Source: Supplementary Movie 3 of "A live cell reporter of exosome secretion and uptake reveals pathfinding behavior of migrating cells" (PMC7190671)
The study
The authors make a brighter, stably expressed version of a pH-sensitive fluorescent reporter for exosomes (small vesicles released when multivesicular bodies fuse with the plasma membrane), and use it to film exosomes and cells in 2D culture, 3D gels and living animals.

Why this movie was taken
It is the 3D culture part of the live imaging. Human HT1080 fibrosarcoma cells in a collagen gel (1.5 mg/ml) stably express two markers. Green is pHluo_M153R-CD63, a pH-sensitive GFP on the exosome protein CD63: almost dark in acidic compartments, bright at neutral pH, as outside the cell; CD63 is also present on the plasma membrane. Magenta is mCherry-CaaX, a plasma membrane marker. Overlap looks white. Single merged panel, widefield epifluorescence, so out-of-focus blur is possible. One frame every 10 min; the printed clock runs from 0 to 460 min. Scale bar 50 µm. No drug or knockdown is stated.

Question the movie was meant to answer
How do cells moving in a 3D gel behave in relation to extracellular CD63-labelled material, if at all?

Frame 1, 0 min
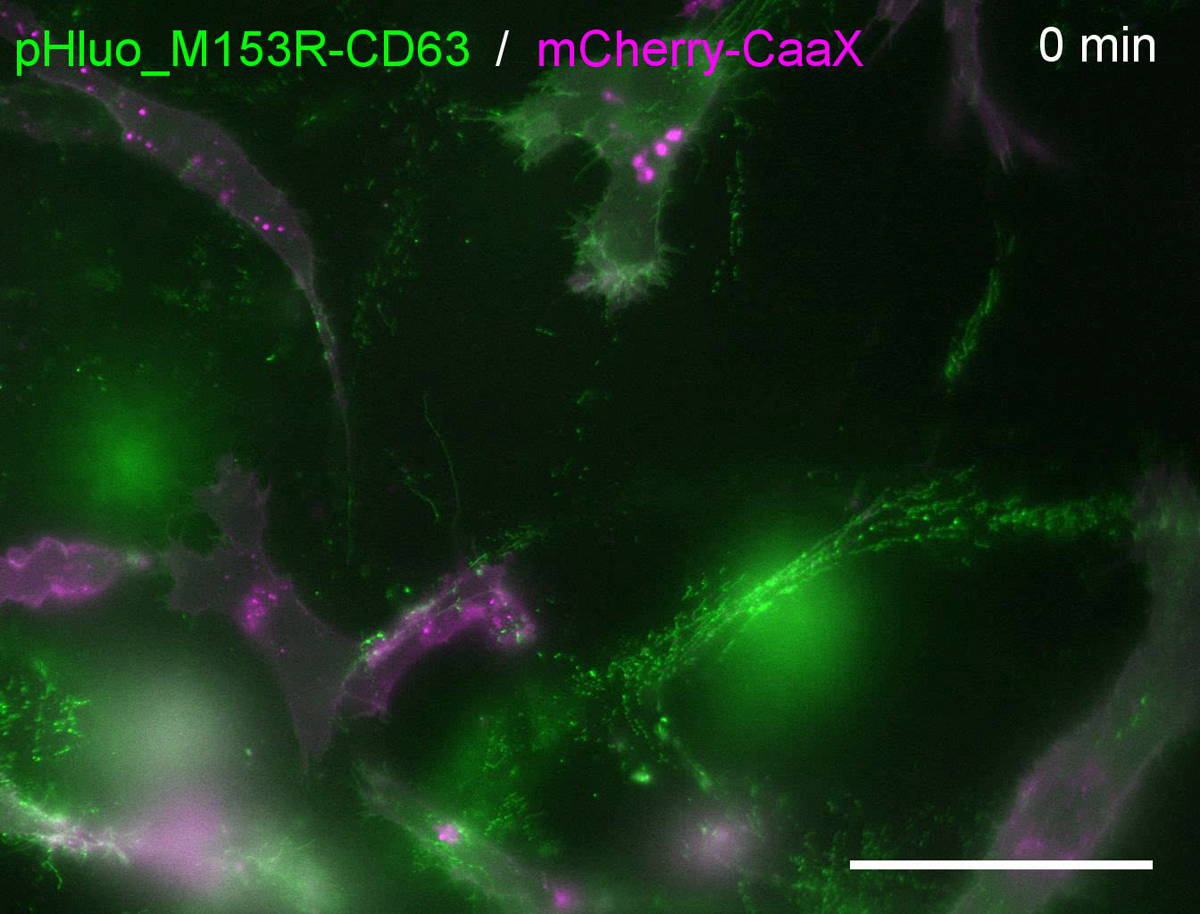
These HT1080 fibrosarcoma cells are spread through collagen, a matrix they typically cross by extending protrusions, gripping fibres and pulling up the rear. Inside them, CD63 is sorted onto vesicles within acidic multivesicular bodies, where the reporter is quenched. When such a body fuses with the plasma membrane, its exosomes meet neutral pH and light up. The movie asks whether migrating cells leave this material behind, follow it or take it up.

At the start, the gel already holds CD63 deposits. Rows of bright puncta run through cell-free spaces, and the largest bundle, roughly 90 µm long, reaches the edge of a large elongated cell. These deposits carry little mCherry-CaaX, which fits exosomes stuck along matrix or former cell paths, although retraction fibres or other membrane remnants rich in CD63 could look similar. One frame cannot show who laid them down, or whether cells are arriving or leaving.

The cells are polarised: one has a broad, spiky front bearing surface CD63, another a long thin tail, and a third has branched lobes near its neighbours. Perinuclear spots show mCherry but little pHluorin, probably acidic endosomes or lysosomes, where mCherry survives and pHluorin is quenched. Broad hazes are probably cells out of focus.

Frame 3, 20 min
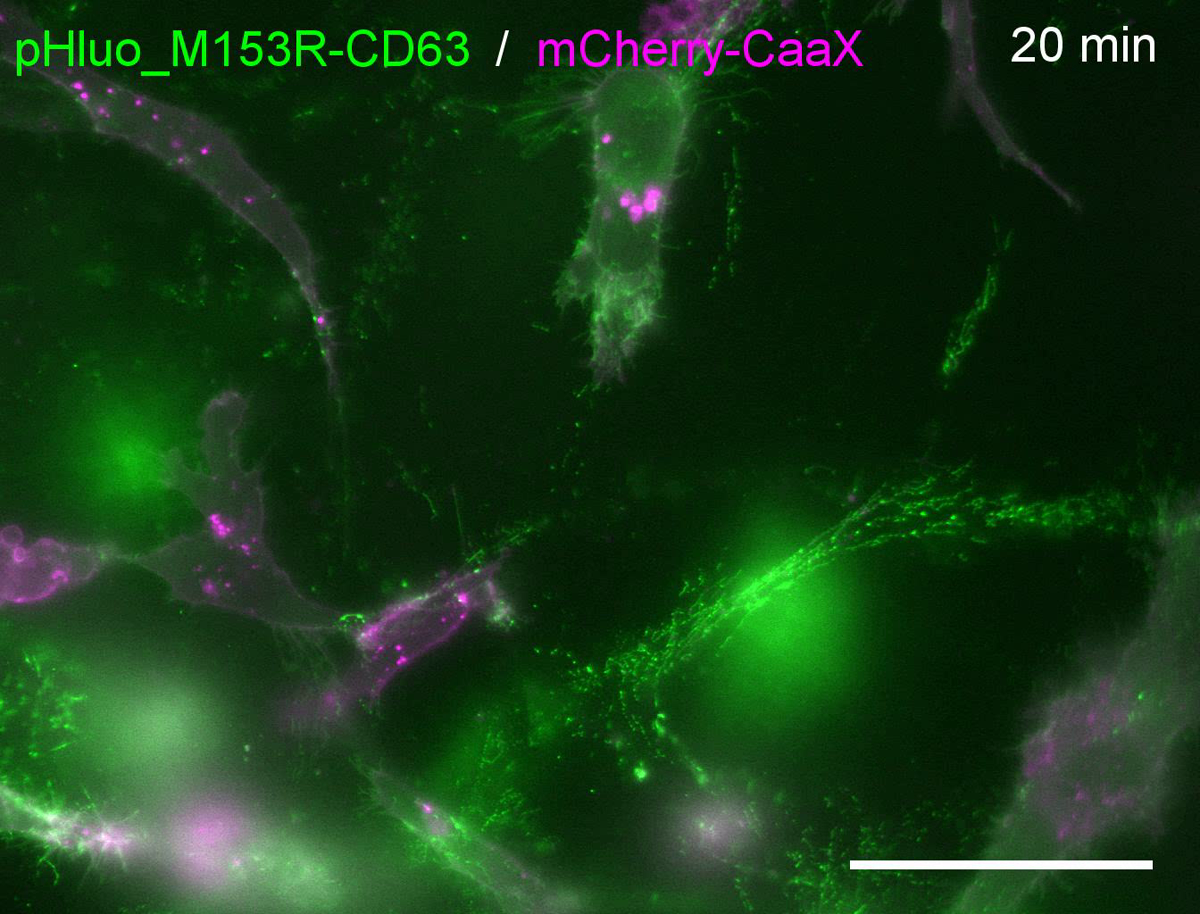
The cells are moving while the CD63 deposits stay put, which fits material anchored to the collagen. The spiky-fronted cell pushes its leading edge about 13 µm forward, faster in the second 10 min, and its mCherry-filled endosomes move up behind. It withdraws its side lobe, leaving fine CD63-bearing fibres, and its tip now reaches a row of puncta present before it arrived. That could be following, or a shared collagen track. Against a general rule, the process above the short bundle extends off to one side of it, its tip about level with the bundle's near end.

The branched cell pulls in its rear within 10 min, leaving thin fibres, while its opposite lobe and endosomes advance. The large elongated cell's edge draws back slightly from the long bundle, hinting, but not proving, that it left the bundle behind.

A CD63-positive thread near the small cell shortens from roughly 20 to 8 µm, so it is probably a retracting membrane process, not an exosome trail.

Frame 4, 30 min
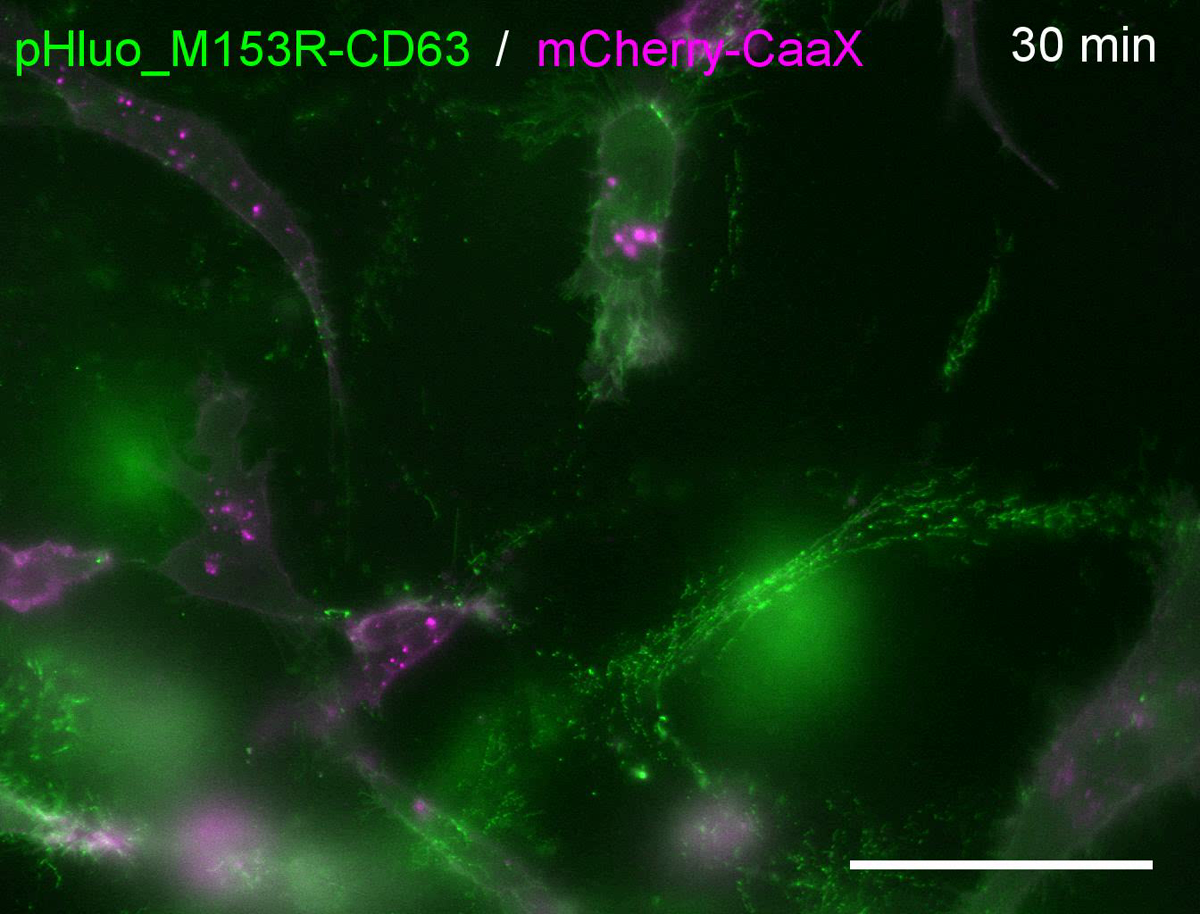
The spiky-fronted cell is now bringing its body up behind its front, as in mesenchymal migration, probably by actomyosin contraction once the front has gripped collagen. Its rear and mCherry-filled endosomes advance about 5-6 µm while the tip gains only about 3 µm, and the retreating rear leaves CD63-bearing fibres. The tip overlaps puncta that lay just ahead of it, and those further along have not moved. Uptake isn't evident, but quenching in acidic endosomes could hide it. A blurred lobe beside the tip suggests the cell is also probing out of the focal plane.

Contact with deposits doesn't commit a cell to following them: the small cell withdraws its process beside a row of puncta, leaving the row and faint mCherry remnants, while keeping a lobe facing another way. The tail above the short bundle also retracts about 5 µm, weakening any case for its following that deposit.

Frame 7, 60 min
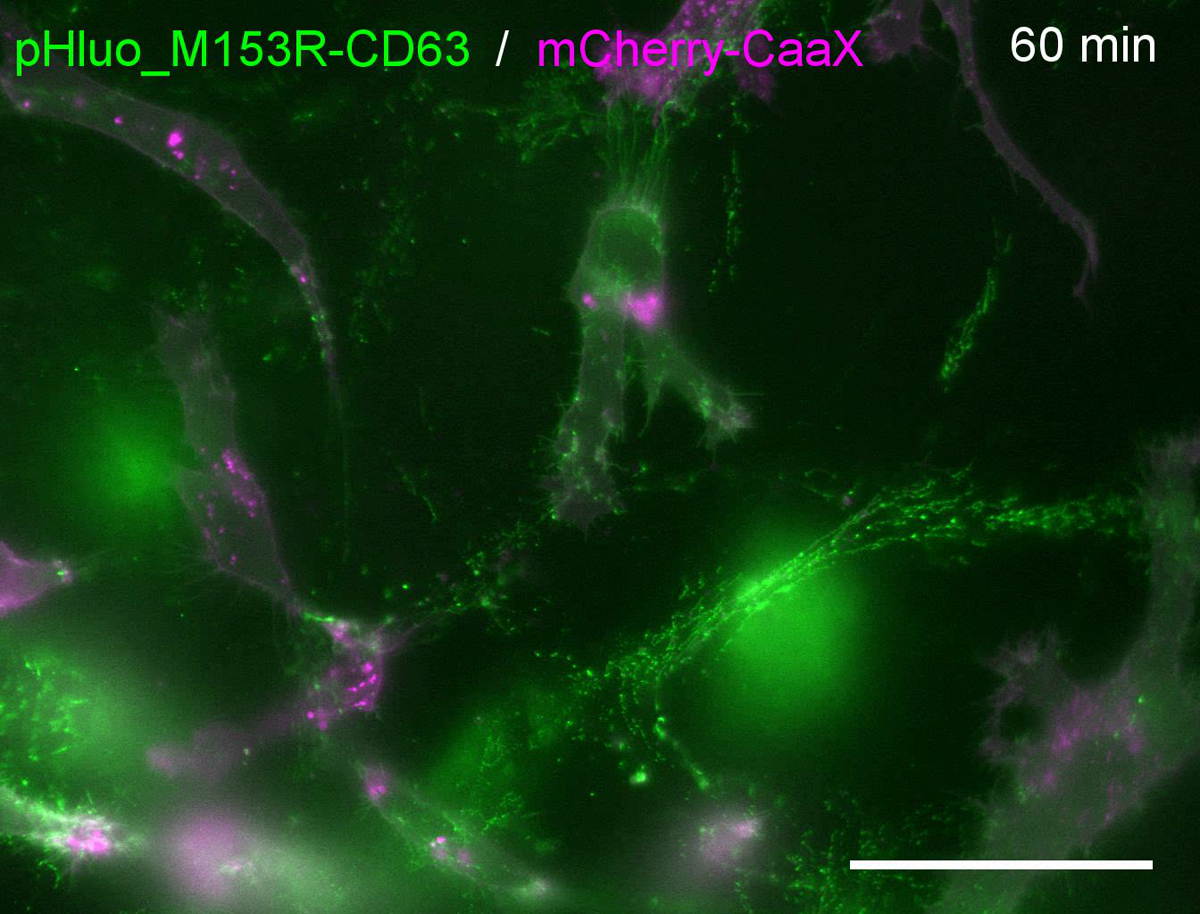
The spiky-fronted cell has switched from gathering itself to full translocation: its front gains about 21 µm, its rear 16 µm, and its endosomes follow. The front splits into two arms, probably two competing adhesion sites. The longer arm covers puncta already ahead of it and reaches the row beside the small cell. This supports following, though a shared collagen track remains possible, and uptake still isn't visible.

Behind it, the rear pulls out CD63-rich, mCherry-poor fibres about 15 µm long. Their attachment to the withdrawing edge suggests drawn-out membrane, but lines coated with exosomes would also carry little mCherry; in 2D, CD63 trails left by HT1080 cells were attributed mainly to exosomes (PMC4435734). A mCherry-bright cell moves about 13 µm into this fibre-rich zone, perhaps as a follower, unless it lies at another depth. The small cell's withdrawn lobe is replaced by additional CD63 puncta and mCherry remnants, so retreat adds to the deposit.

The process above the short bundle re-extends about 18 µm, bypassing the bundle, so its earlier shortening was temporary. The large elongated cell sends out a broad side lobe and again overlaps the long bundle's end, weakening my suggestion that it was leaving.

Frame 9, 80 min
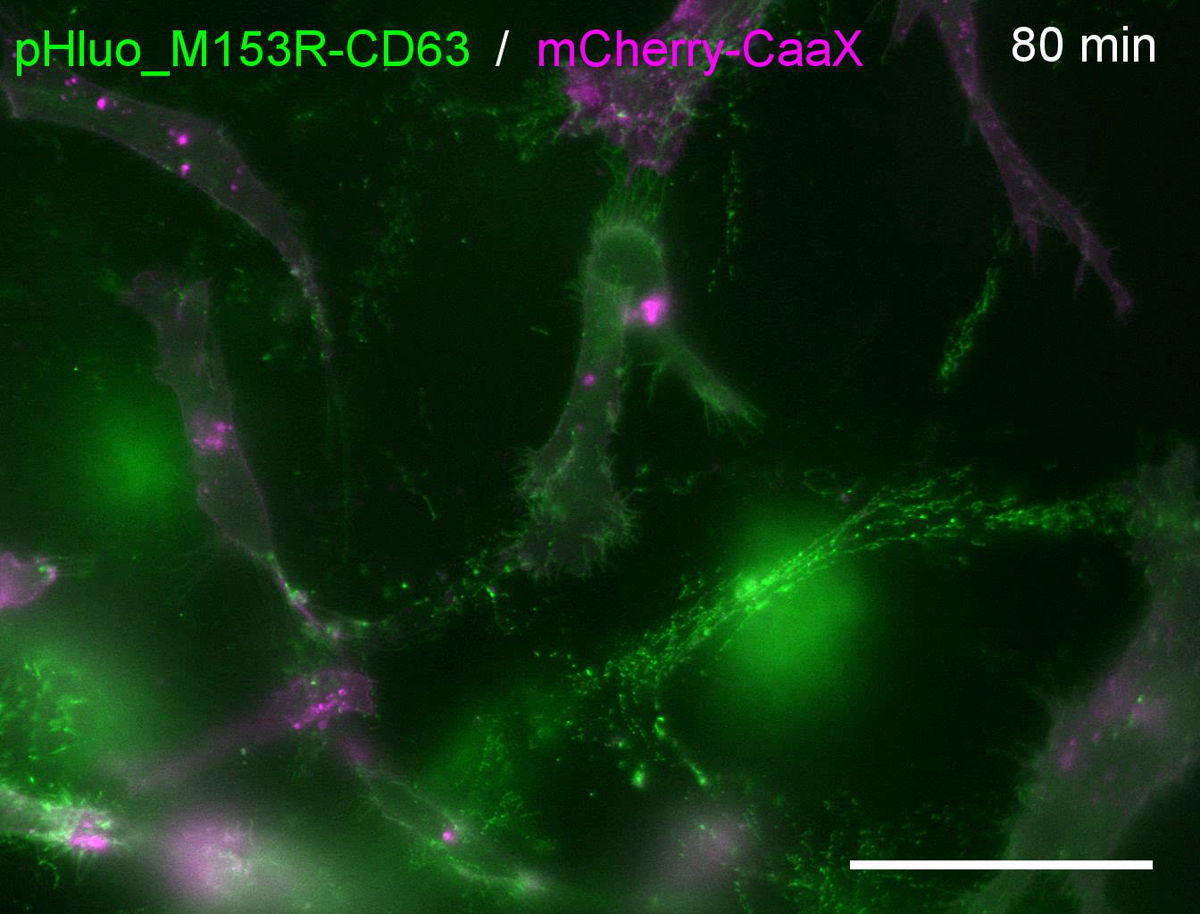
The spiky-fronted cell is settling the competition between its two arms, which makes its movement directional. The longer arm spreads into a fan and gains about 8 µm over the near end of the puncta row, and a small mCherry-filled endosome moves about 13 µm into it. The other arm loses its spread tip and by 80 min is a narrow spike ending in thin, mCherry-poor, CD63-bearing fibres, probably because its adhesions are releasing. Following the row is more plausible, though shared collagen guidance remains possible; puncta ahead stay put, and uptake isn't evident.

The cell behind advances another 11 µm, roughly evenly, and now overlaps the fibres left by the leader's rear. That strengthens the follower idea, although widefield imaging cannot prove contact.

The large elongated cell makes a similar choice: it withdraws its side lobe about 10 µm while spreading slightly over the long bundle's end. The branched and small cells move apart, leaving fine CD63 strands where they met. The process above the short bundle advances and branches, with one spur near the bundle but its tip still bypassing it.

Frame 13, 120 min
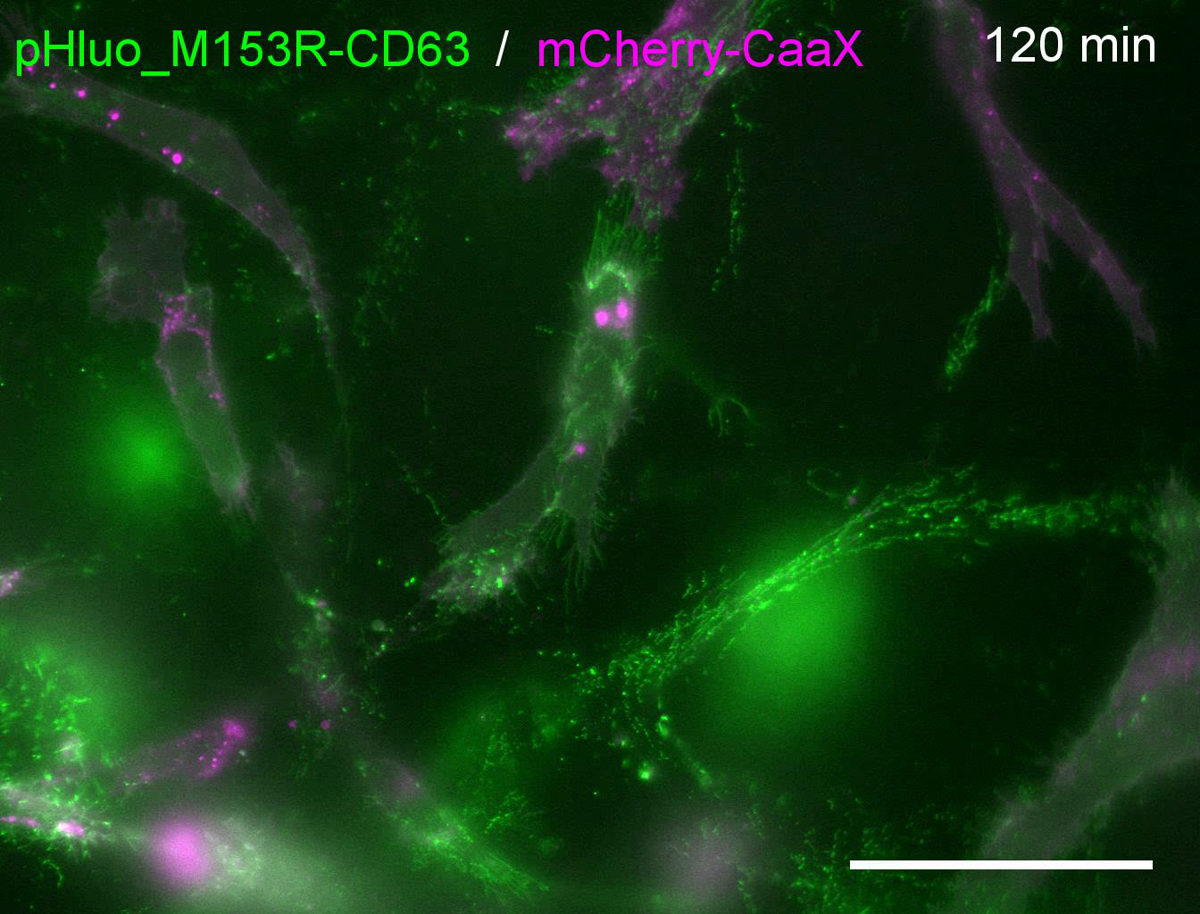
The leading spiky-fronted cell turns onto the CD63 row, which strengthens the case for following. By 100 min its fan has split into two lobes. The one over the row gains about 15 µm overall, while the other narrows to a spiked process, probably losing the contest for adhesion. Puncta stay bright beneath or against the winning lobe, so many are probably still extracellular; uptake is not evident. A round, probably nuclear, region slides forward past the large endosomes, leaving them behind it, while the rear advances only about 6 µm. The abandoned arm collapses by 90 min to a faint, forked CD63-bearing fibre.

The presumed follower gains about 9 µm over the leader's fibres but also sends out a side lobe, so it isn't committed to them.

At the row's far end, the branched cell withdraws its tail about 25 µm and the small cell pulls back about 20 µm, leaving CD63 puncta with mCherry remnants: trail-making by retreat. A blurred process then appears over these fresh puncta and reaches beside the branched cell's tail. It probably belongs to the spindle-shaped cell beyond the small one, extending or entering focus, and is a second candidate for following. Other deposits don't capture cells: the large elongated cell draws back slightly from the long bundle, and the spur runs alongside the short bundle without turning onto it.

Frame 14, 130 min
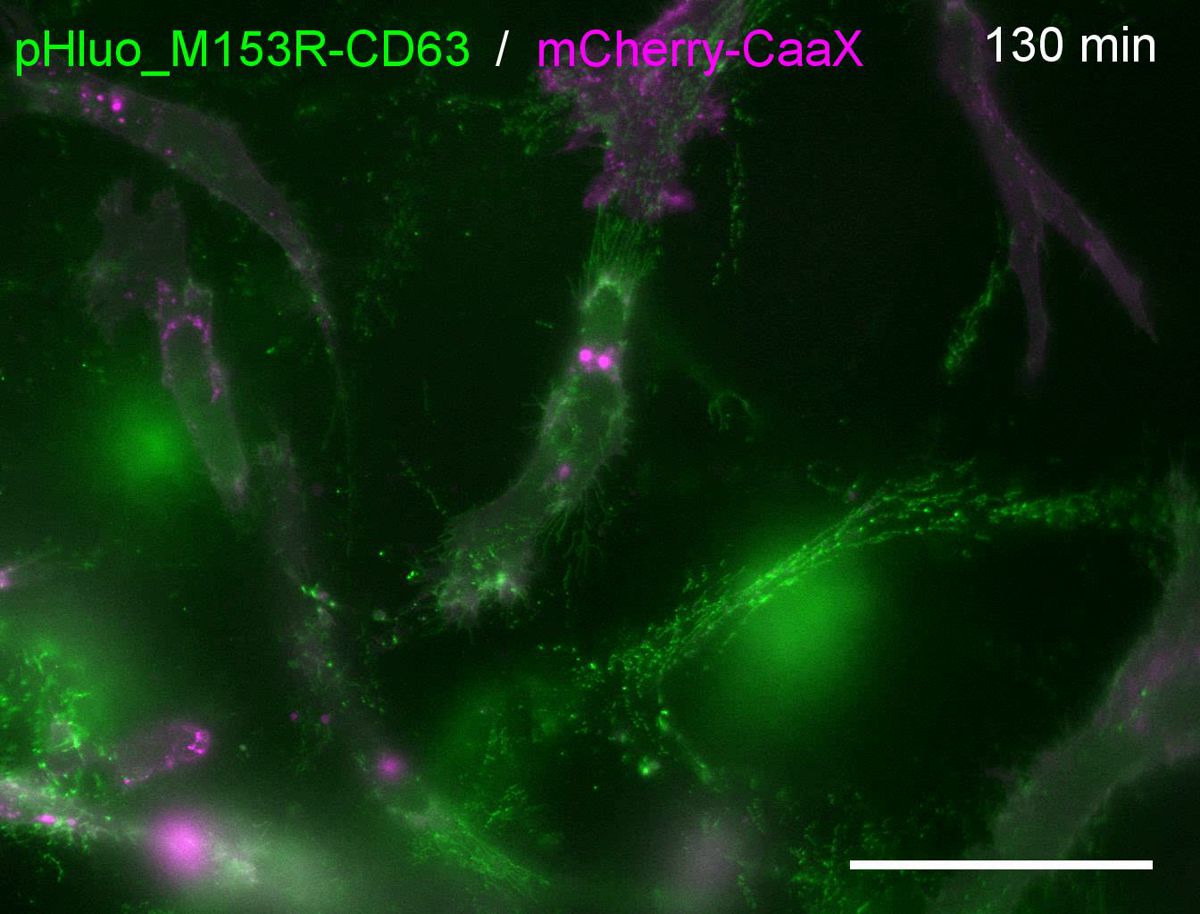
The leading cell has settled its front's contest: the losing lobe's membrane pulls back about 8-10 µm, leaving fine CD63-bearing fibres, while the lobe over the row persists. That lobe broadens slightly to one side but gains almost no ground along the row, so following isn't strengthened here. The contents move instead: the large mCherry-filled endosomes advance about 7 µm, the presumed nucleus about 4 µm and the rear only about 3 µm. The endosomes are catching up with the nucleus while the rear stretches, probably still held by adhesions. Uptake remains unproven.

The follower withdraws its side lobe by about 8 µm and reforms a front with two short lobes over the leader's fibres, with little net advance. It is therefore more aligned with them than I suggested at 120 min.

Beyond the row, the faint process beside the branched cell's tail is clearer and can be traced back over the CD63 puncta toward the spindle cell, whose mCherry-filled endosomes advance about 4 µm in the same line. That makes the spindle cell its likely owner, although the process lies out of focus. Near the short bundle, the other cell's spur extends another 8 µm and draws level with the bundle's far end without turning onto it.

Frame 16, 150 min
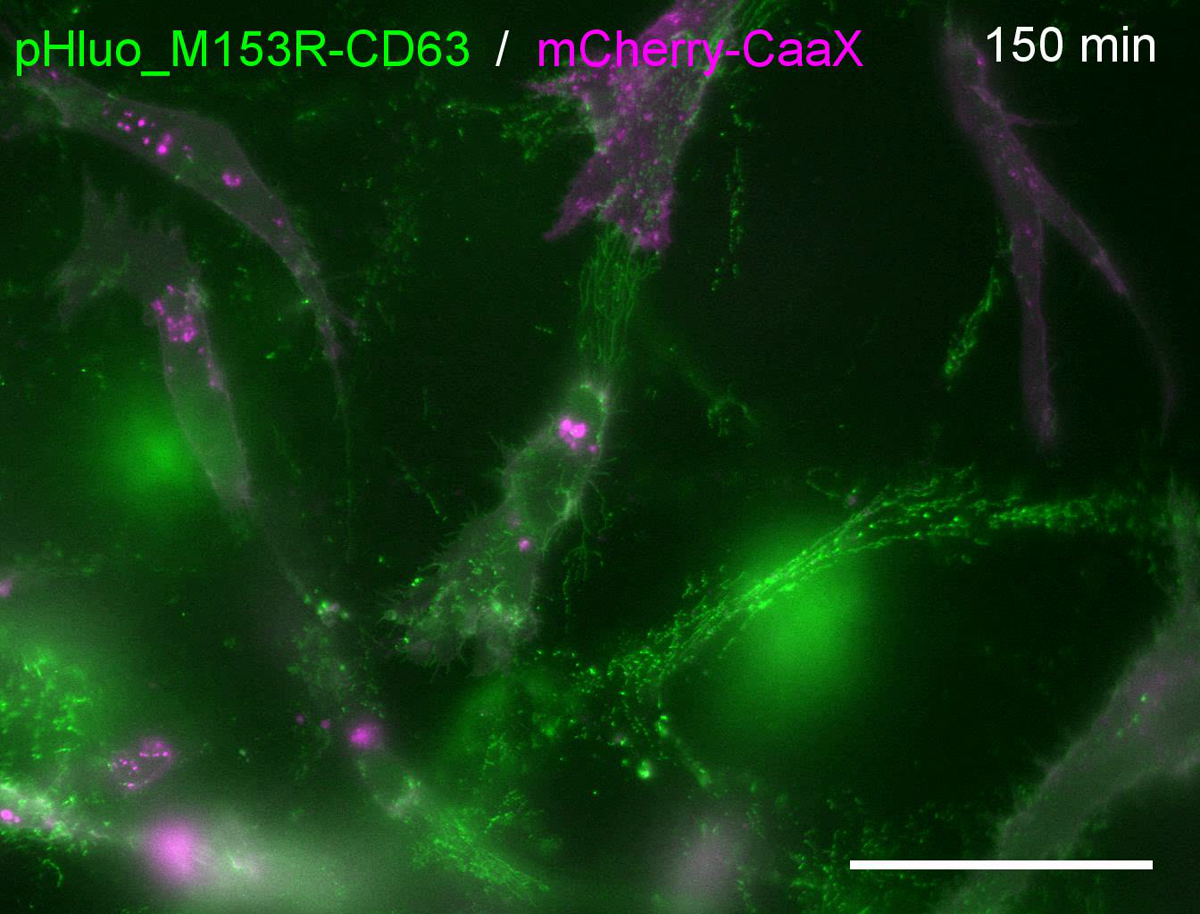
The leading cell now releases its stretched rear, completing the translocation step that stalled before 130 min. Its rear advances about 17 µm, fairly evenly, and its large endosomes about 12 µm, probably by actomyosin contraction as rear adhesions let go. This outpaces the follower's roughly 5 µm advance, so the CD63-rich, mCherry-poor fibres between them lengthen from about 11 to 23 µm. Their growth with the gap suggests drawn-out membrane tethers, though exosomes may coat them.

The leader's front gains about 8 µm and also widens sideways, reaching puncta and a small ring-shaped body that had not moved. Following therefore regains support, although the broad front is not confined to the row. The puncta stay bright on contact, so uptake remains unproven.

The spindle cell brings its body up: its mCherry-filled endosomes advance about 7 µm toward the CD63 puncta left by its neighbours, and its rear draws in from a fan of CD63-bearing fibres. The tip of its process blurs by 140 min, by retracting or leaving focus. Near the short bundle, the bypassing spur gains about 11 µm and passes the bundle's end, while its sister branch thins to a filament, so this cell's choice of front does not depend on that deposit.

